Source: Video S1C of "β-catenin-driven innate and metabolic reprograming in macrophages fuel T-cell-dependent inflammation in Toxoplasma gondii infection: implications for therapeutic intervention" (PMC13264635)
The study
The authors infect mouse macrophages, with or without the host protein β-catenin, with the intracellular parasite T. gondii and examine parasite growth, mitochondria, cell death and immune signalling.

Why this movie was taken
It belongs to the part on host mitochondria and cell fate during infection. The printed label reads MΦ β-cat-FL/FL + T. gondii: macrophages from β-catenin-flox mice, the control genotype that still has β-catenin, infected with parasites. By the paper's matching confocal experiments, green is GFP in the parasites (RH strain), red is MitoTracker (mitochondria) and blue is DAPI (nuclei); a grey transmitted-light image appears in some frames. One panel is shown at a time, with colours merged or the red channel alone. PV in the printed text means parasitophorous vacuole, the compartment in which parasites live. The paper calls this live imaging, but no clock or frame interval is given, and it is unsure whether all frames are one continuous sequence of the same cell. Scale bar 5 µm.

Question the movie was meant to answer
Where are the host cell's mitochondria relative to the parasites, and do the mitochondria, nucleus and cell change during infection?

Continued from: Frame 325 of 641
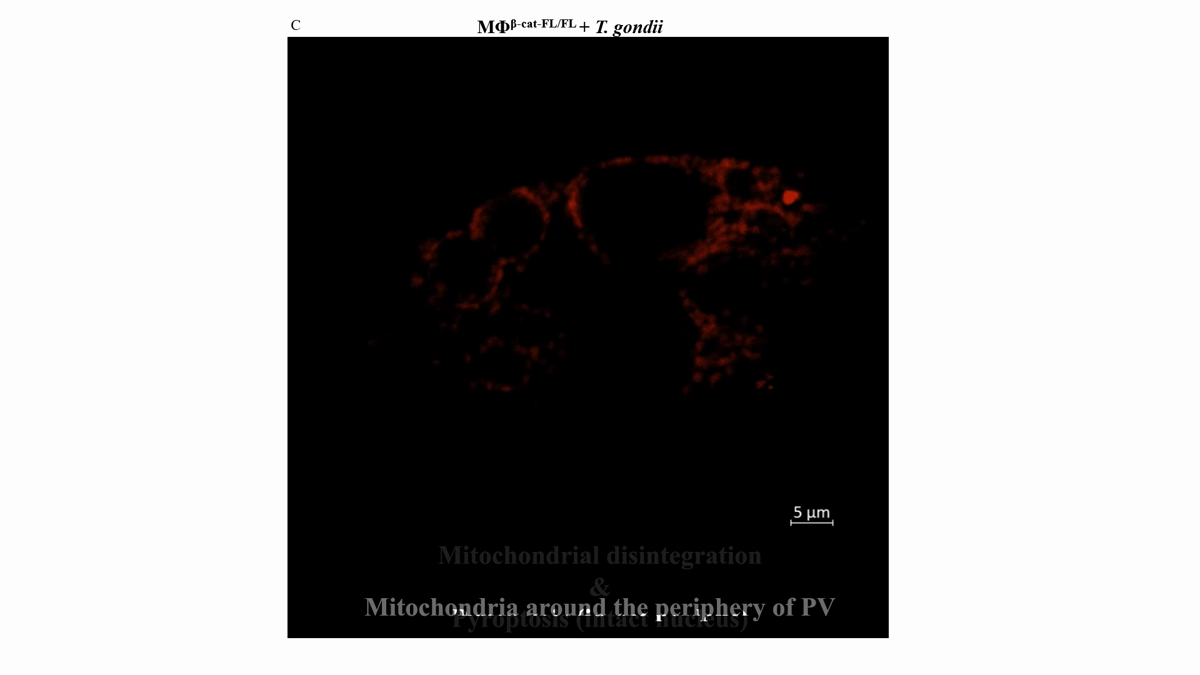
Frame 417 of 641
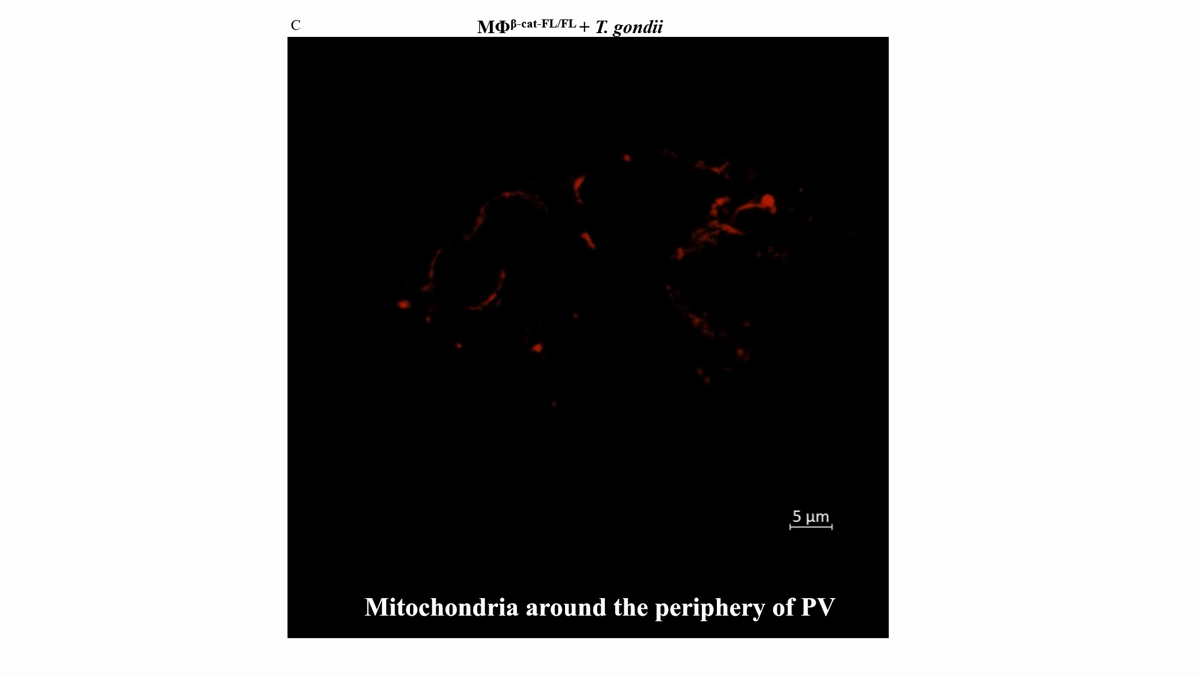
The macrophage's mitochondria lose their near-continuous cover around the vacuoles, but what remains still lies mostly along vacuole borders. MitoTracker first dims and blurs nearly everywhere. It then sharpens abruptly into thinner segments and compact dots, some in cytoplasm that had looked empty, before several of these slowly fade. These are the earlier merged views replayed in order with the dimmest ones left out, and the jump lands on the step where every channel had brightened. The sharpening is therefore a skipped interval with changed imaging, and the dots need not be newly fragmented mitochondria.

The later loss is uneven. The arc beneath the bright parasite cluster breaks up and a dot far from the vacuoles nearly disappears, while an arc on a smaller vacuole and other dots persist. Uneven depolarization, local movement or a small plane change could explain this. Persistent arcs fit tethering, though crowding remains possible. The compact spot now appears to join a curved segment, further favouring host origin, although overlap is possible. As a replay, this is not independent evidence of mitochondrial decline, and MitoTracker alone cannot show whether the cell is dying.

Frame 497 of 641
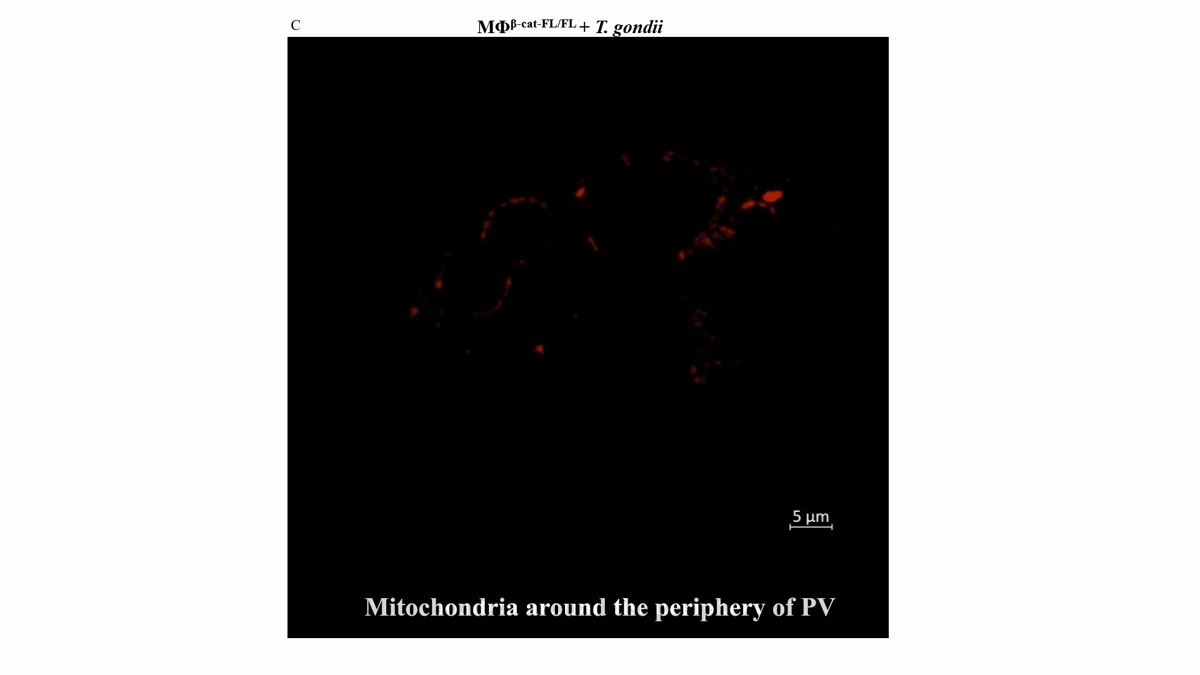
The macrophage's mitochondria keep their places along the vacuoles, but change from short, curved segments into rows of separate dots about 1 µm apart, most clearly around the vacuoles farthest from the compact bright spot. Probably the tubules are dividing or swelling into beads, as stressed or depolarizing mitochondria do elsewhere. A slight plane shift, or fading of thin stretches between thicker ones, could also produce this look. Because the dots still trace vacuole curves, contact at the vacuole surface seems to outlast network continuity, which fits tethering.

MitoTracker dims nearly everywhere, most beneath the parasite cluster, while the compact spot stretches from roughly 1.6 to 2.3 µm long. It looks constantly bright, but it is at the display's ceiling, so it may be fading too and uniform bleaching is not excluded. Its change of shape, rather than its brightness, suggests clumped or swollen mitochondria that move or turn within the plane. It now looks separate from the neighbouring segment, so the earlier apparent join was probably overlap and weaker evidence for host origin. These are again the last merged views of the intact cell, replayed as a few held images, so they add detail without showing further loss.

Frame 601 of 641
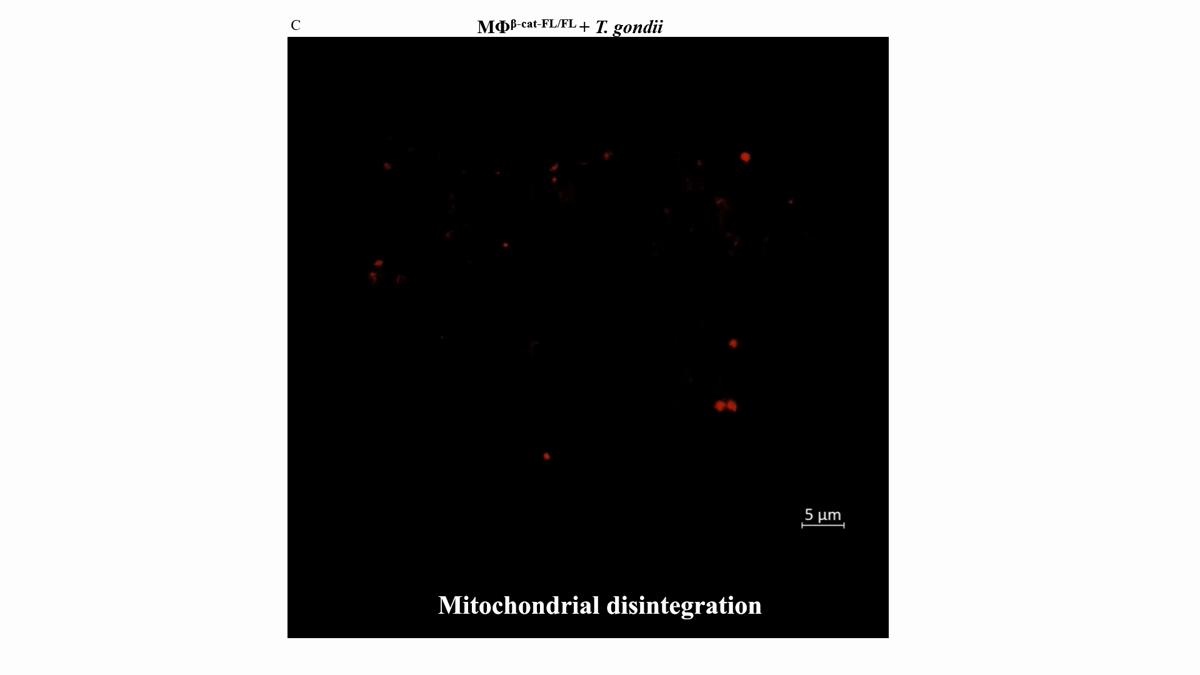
The macrophage's vacuole-bound mitochondria lose a little more continuity, then the movie cuts to the wrecked cell seen earlier, so their breakdown is skipped. Just before the cut, one view not shown in the merged sequence still has beaded arcs tracing the vacuoles, while the compact spot changes from elongated to round and parts from a short segment beneath it. Clumped mitochondria may be separating or rounding up there, although a plane shift could do the same. The label already reads "disintegration" over this view, although mitochondria still line the vacuoles.

After the cut, the arcs are gone and MitoTracker marks scattered, rounded dots up to about 1 µm across, including the familiar touching pair. Across two snapshots these shift by only about 0.3 µm and neither fuse nor spread, while much fainter traces persist between them. Swollen, fragmented mitochondria cut off from normal transport would behave this way. Their brightness need not mean they still respire, since some MitoTracker dyes stay bound after membrane potential falls. "Disintegration" fits this end state, but the frames do not show whether parasite damage, host lytic death or something else caused it.

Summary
*Toxoplasma* tachyzoites grow inside parasitophorous vacuoles, and host mitochondria gather at the vacuole membrane; RH parasites tether them through MAF1 [PMC4004538]. The movie is a series of separate snapshots, each held for many frames. No clock is given, so frame numbers mark order, not elapsed time.

At frame 1, one intact β-catenin-sufficient macrophage holds many vacuoles, the largest packed with parasites and about 16 µm across, with MitoTracker rims around several. Through frame 159 these rims and the parasites' GFP fade, while the cell stays closed and its nucleus keeps separate chromocenters. At frame 161 the same cell continues at its next time point, apparently with brighter settings, and the rims reappear, then fade and break up through frame 221. By frame 237 the movie has cut to a wrecked cell with scattered MitoTracker dots, a coarse cytoplasm and a rounded, unfragmented nucleus. Parasite GFP drops sharply at frame 277.

MitoTracker alone, from frame 325, replays these views in order without the dimmest ones: arcs around vacuoles break into dots by frame 497. One further view of the intact cell follows, then the wrecked cell's dots again by frame 601. Neither parasite division, egress nor host rupture is seen happening.

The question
The movie answers partly. It clearly shows where mitochondria lie in the intact cell: along vacuole borders and in the gaps between vacuoles, with little signal in the central cytoplasm (frames 1, 161 and 325). Rims weaken and become beaded (frames 159 and 497). The fading is shared with GFP and partly reversed when the imaging changes, so it is probably largely bleaching and focus. The beading may be real fragmentation, but a plane change is not excluded, and repeated illumination of a MitoTracker dye can itself depolarize mitochondria [PMC6009383]. Frames 237 and 601 show scattered mitochondrial dots and a damaged cell with an unfragmented nucleus. This fits lytic death, but does not identify pyroptosis, because no gasdermin or caspase marker is shown. Egress could also wreck a cell: the companion movie of this genotype shows many free tachyzoites around host debris at 24–30 h. The transition is cut out, so the movie cannot show that the first cell became the second, or what caused the damage.

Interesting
1. Mitochondrial cover is patchy: the largest vacuole is nearly bare toward the central cytoplasm (frame 325). Tethers may be unevenly distributed, or mitochondria may be trapped where vacuoles crowd. The pattern is fairly certain in this plane, the cause uncertain. Three-dimensional imaging of MAF1-deficient and complemented parasites, matched for vacuole size, would test this.

2. A compact MitoTracker spot changes between round and elongated while nearby arcs bead (frames 417–549). It could be clumped or swollen host mitochondria, or a parasite mitochondrion. Its apparent resistance to fading is not evidence, because it is at the display's ceiling. Confidence is low. Separate host and parasite mitochondrial markers, a potential-sensitive dye within range and electron microscopy could decide.

3. In the wrecked cell, mostly rounded parasites lose 75–98% of their GFP in one step while DAPI and MitoTracker hold steady (frame 277). In the intact cell GFP fell gently, and MitoTracker at least as fast, so ordinary bleaching fits poorly. Dying parasites may leak GFP, but a changed GFP setting or a long unseen interval is as likely; confidence is low. Fixed settings, a membrane-impermeant dye and a recorded clock would separate these.

